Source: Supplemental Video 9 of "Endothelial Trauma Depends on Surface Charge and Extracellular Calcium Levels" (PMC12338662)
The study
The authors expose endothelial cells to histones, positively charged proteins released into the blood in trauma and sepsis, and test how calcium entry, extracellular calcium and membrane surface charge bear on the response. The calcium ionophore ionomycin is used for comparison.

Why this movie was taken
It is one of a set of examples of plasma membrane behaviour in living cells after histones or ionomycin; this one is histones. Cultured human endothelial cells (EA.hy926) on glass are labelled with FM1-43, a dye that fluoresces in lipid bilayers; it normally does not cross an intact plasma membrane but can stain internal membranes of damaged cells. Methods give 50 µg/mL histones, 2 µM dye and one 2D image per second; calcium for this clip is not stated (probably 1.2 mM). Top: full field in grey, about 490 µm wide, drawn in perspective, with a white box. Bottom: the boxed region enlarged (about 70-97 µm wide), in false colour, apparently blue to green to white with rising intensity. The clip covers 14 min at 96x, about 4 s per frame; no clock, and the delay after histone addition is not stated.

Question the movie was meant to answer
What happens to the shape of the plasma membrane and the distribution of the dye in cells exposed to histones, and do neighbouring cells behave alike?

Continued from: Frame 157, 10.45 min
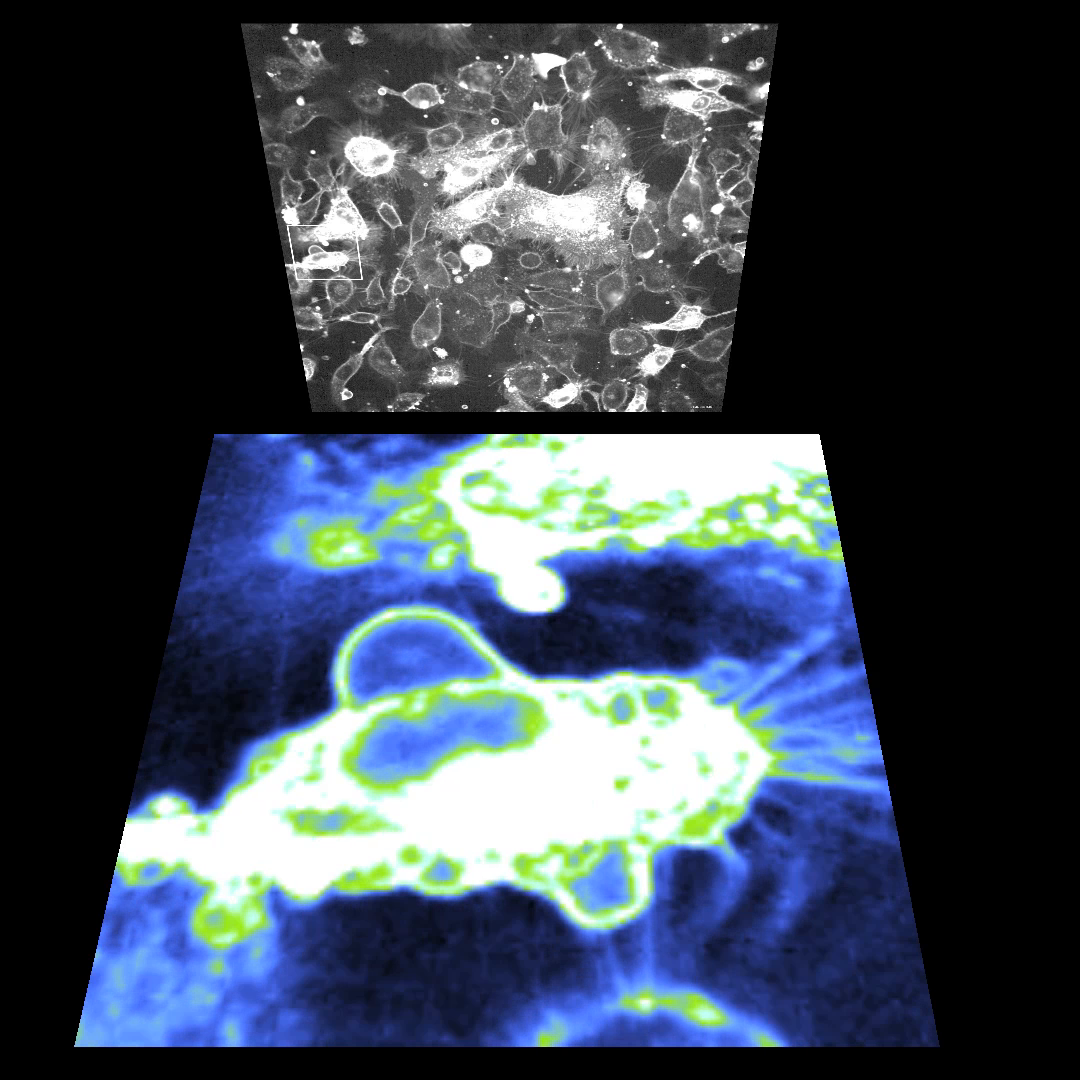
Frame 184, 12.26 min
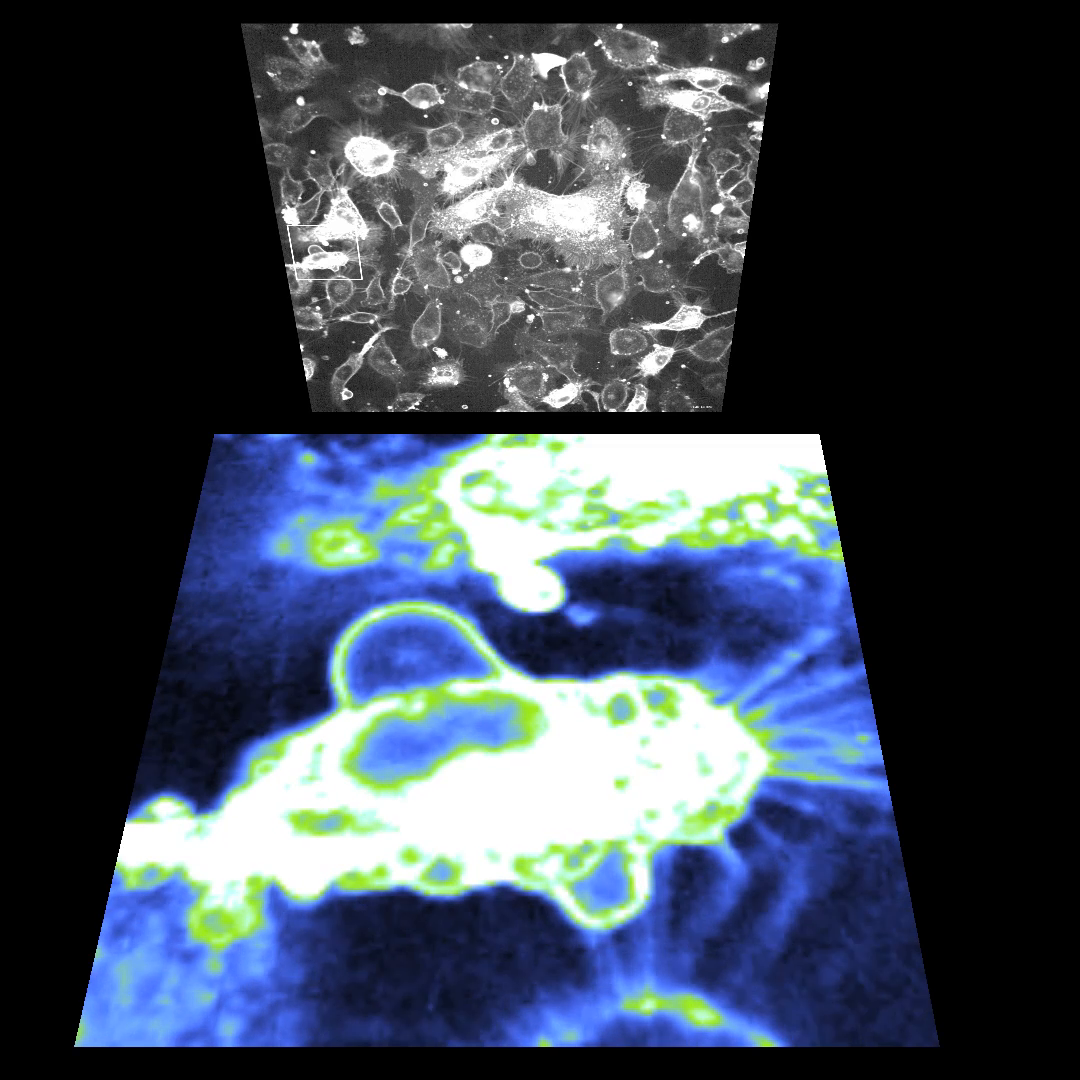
The injured cell's first bleb is still creeping outward but more slowly, rising by roughly half to one micrometre, so the force inflating it is probably nearing balance with membrane tension and any remaining cortex. Its rim stays continuous and it neither retracts nor detaches, again giving no sign of cortical repair.

The new events are outside the cell. A small FM1-43-stained body, probably a membrane vesicle or fragment, appears beneath the loaded neighbour's bleb at about 11.05 min, touches or nears the injured cell's surface beside the first bleb between 11.4 and 11.9 min, then lies by the neighbour's bleb again at 12.26 min. If this is one particle, moving several micrometres in some 20 s without a fixed direction suits loose diffusion, perhaps on a tether. Its release is not seen, so it is not evidence of shedding from either cell.

The nucleus, second bleb and retraction fibres hold, and the lower neighbour still excludes dye. In the wider field, a flat cell that had stayed evenly faint starts to brighten around its nucleus at about 12 min, the onset of another probable barrier loss.

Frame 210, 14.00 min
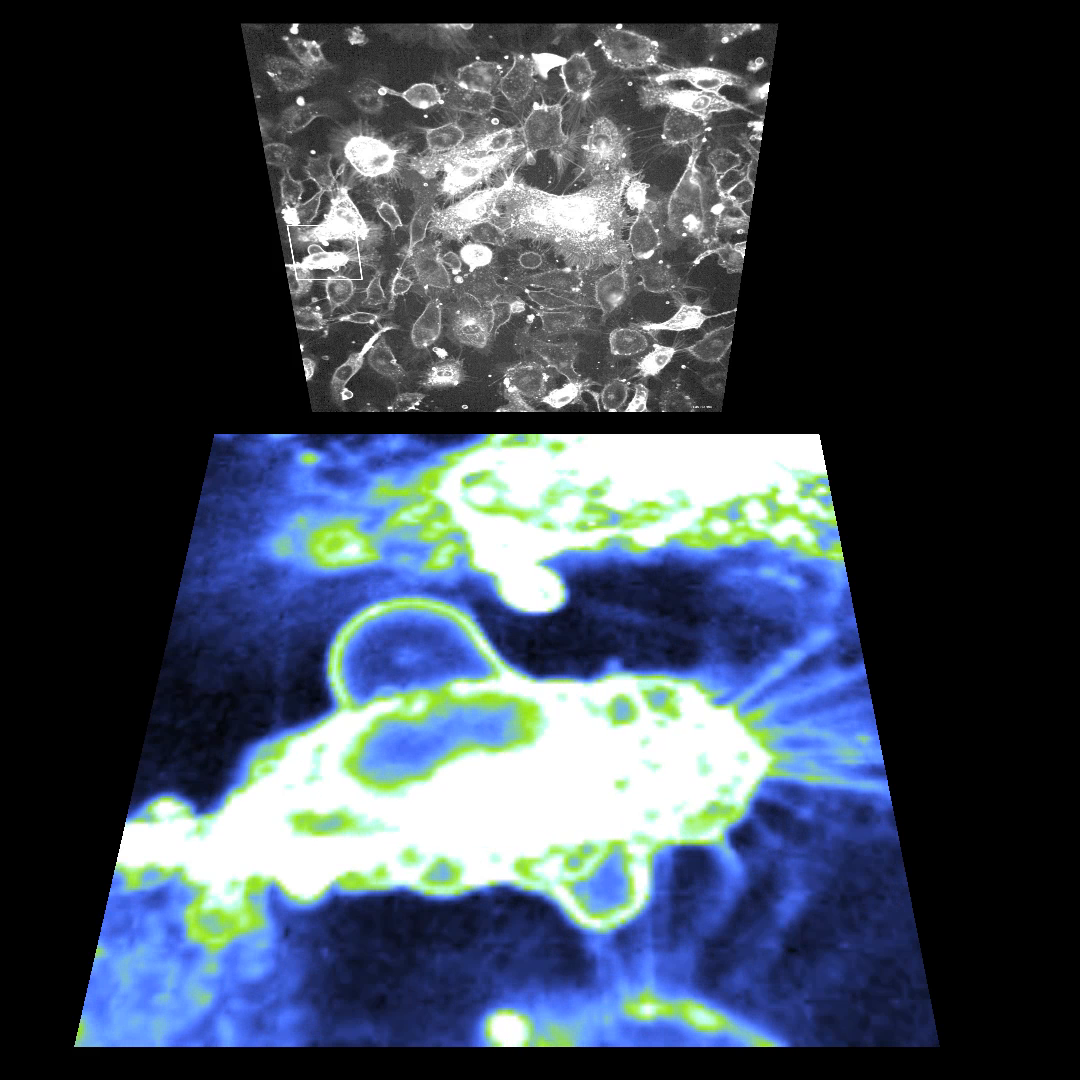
The first injured cell has almost reached mechanical balance: its first bleb rises by only about half a micrometre, with no retraction or rupture. The second bleb, nucleus and retraction fibres hold, so the cell ends the clip leaky but attached, without visible repair.

Injury is still starting elsewhere. In the wider field, the flat cell beyond the large, heavily stained cells goes on to gain strong FM1-43 staining around its nucleus, probably a delayed loss of barrier like that of the first cell, while many neighbours remain merely outlined. Cells under the same exposure thus fail minutes apart, perhaps because histone binding, calcium entry or repair capacity differs.

The lower neighbour may now be next. A bright body appears in place at its margin at about 13.0 min, brightens within some 20 s to a few micrometres across and persists; it could be a new bleb or a vesicle that settled there. From about 13.2 min the cell itself, steady until now, begins to brighten across its outline and interior. A surface spot followed within seconds by internal staining resembles the first cell's onset and suggests an early leak, though flooding is not reached before the clip ends. The small drifting body moves from beneath the loaded neighbour's bleb to the injured cell's surface, fading in and out of focus, which supports loose diffusion.

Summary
Endothelial cells depend on a sealed plasma membrane backed by an actin cortex. FM1-43 reports barrier loss because it reaches internal membranes when the plasma membrane leaks. At 0 min the population is already mixed: some cells are loaded with dye, while the enlarged cell is only outlined. A thin process between it and its loaded neighbour beads by about 1–2 min, while a faint fold emerges beside it. From about 2.8 min that fold inflates into a bleb, and internal staining begins within seconds and is clear by 3.6 min. Dye floods the perinuclear membranes and, almost a minute behind, the meshwork toward the fibre-bearing end by about 5 min, accumulating further to about 7 min. A second bleb rounds up from about 3.4 min. The first bleb stalls near 7 µm high from about 4.4 to 6 min, swells again to about 10 µm by 10.5 min, then slows, ending near 11 µm; neither retracts or bursts. The cell stays attached, with no visible repair. Elsewhere, other cells load at different times: one from the start of the clip, others from about 6, 9.4 and 12 min, and the lower neighbour begins to brighten after 13 min. Calcium entry, cortical weakening and lipid scrambling are plausible links, but none is measured.

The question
The movie answers partly. In the enlarged cell, the membrane forms two smooth, persistent blebs while FM1-43 goes from a thin outline to intense internal staining with a brighter rim; compare 0.00, 3.62 and 6.83 min. By 10.45 and 14.00 min the first bleb has grown into an overhanging dome, and the nucleus and both bleb lumens remain comparatively poor in dye. Neighbours do not behave alike: some are loaded from the start, others fail minutes later, abruptly or gradually, and many stay outlined to the end. The lower neighbour gains a bright body at about 13.0 min and then starts to take up dye without flooding before the clip ends. A companion clip of this field, described as following histone application, starts about 6 min earlier and already shows several loaded cells while the enlarged cell is still outlined, so this clip is not an uninjured baseline. Without an untreated control, exact histone timing or a calcium readout, the movie cannot establish cause, and only one failure is resolved in detail.

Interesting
1. The first bleb arises at a fold that emerged beside the beading process over the preceding two minutes, before any internal dye rise. This might mark a locally weakening cortex or a membrane reserve. Confidence in the location and order is high, but a causal link is speculative from one cell. Imaging actin and calcium together with FM1-43 at higher speed in many cells would show which changes first.

2. The first bleb's lumen looks fainter at 14.00 than at 6.83 min, while its rim stays bright; the second bleb, which barely grows, shows no such dimming. Swelling could dilute small membranes or soluble contents, but focus and dome height could also lower the signal, so confidence is low. Z-stacks with a cytosolic marker and an ER marker would separate these, and osmotic protectants would test whether water entry drives the renewed growth.

3. Retraction fibres persist and brighten with dye, although the barrier fails and blebs form. Adhesion may therefore outlast cortical and membrane integrity. The persistence is clear, but its mechanism is not. Labelled integrin or talin, with actin and an impermeant DNA dye, could test whether these adhesions remain engaged in lethally injured cells.

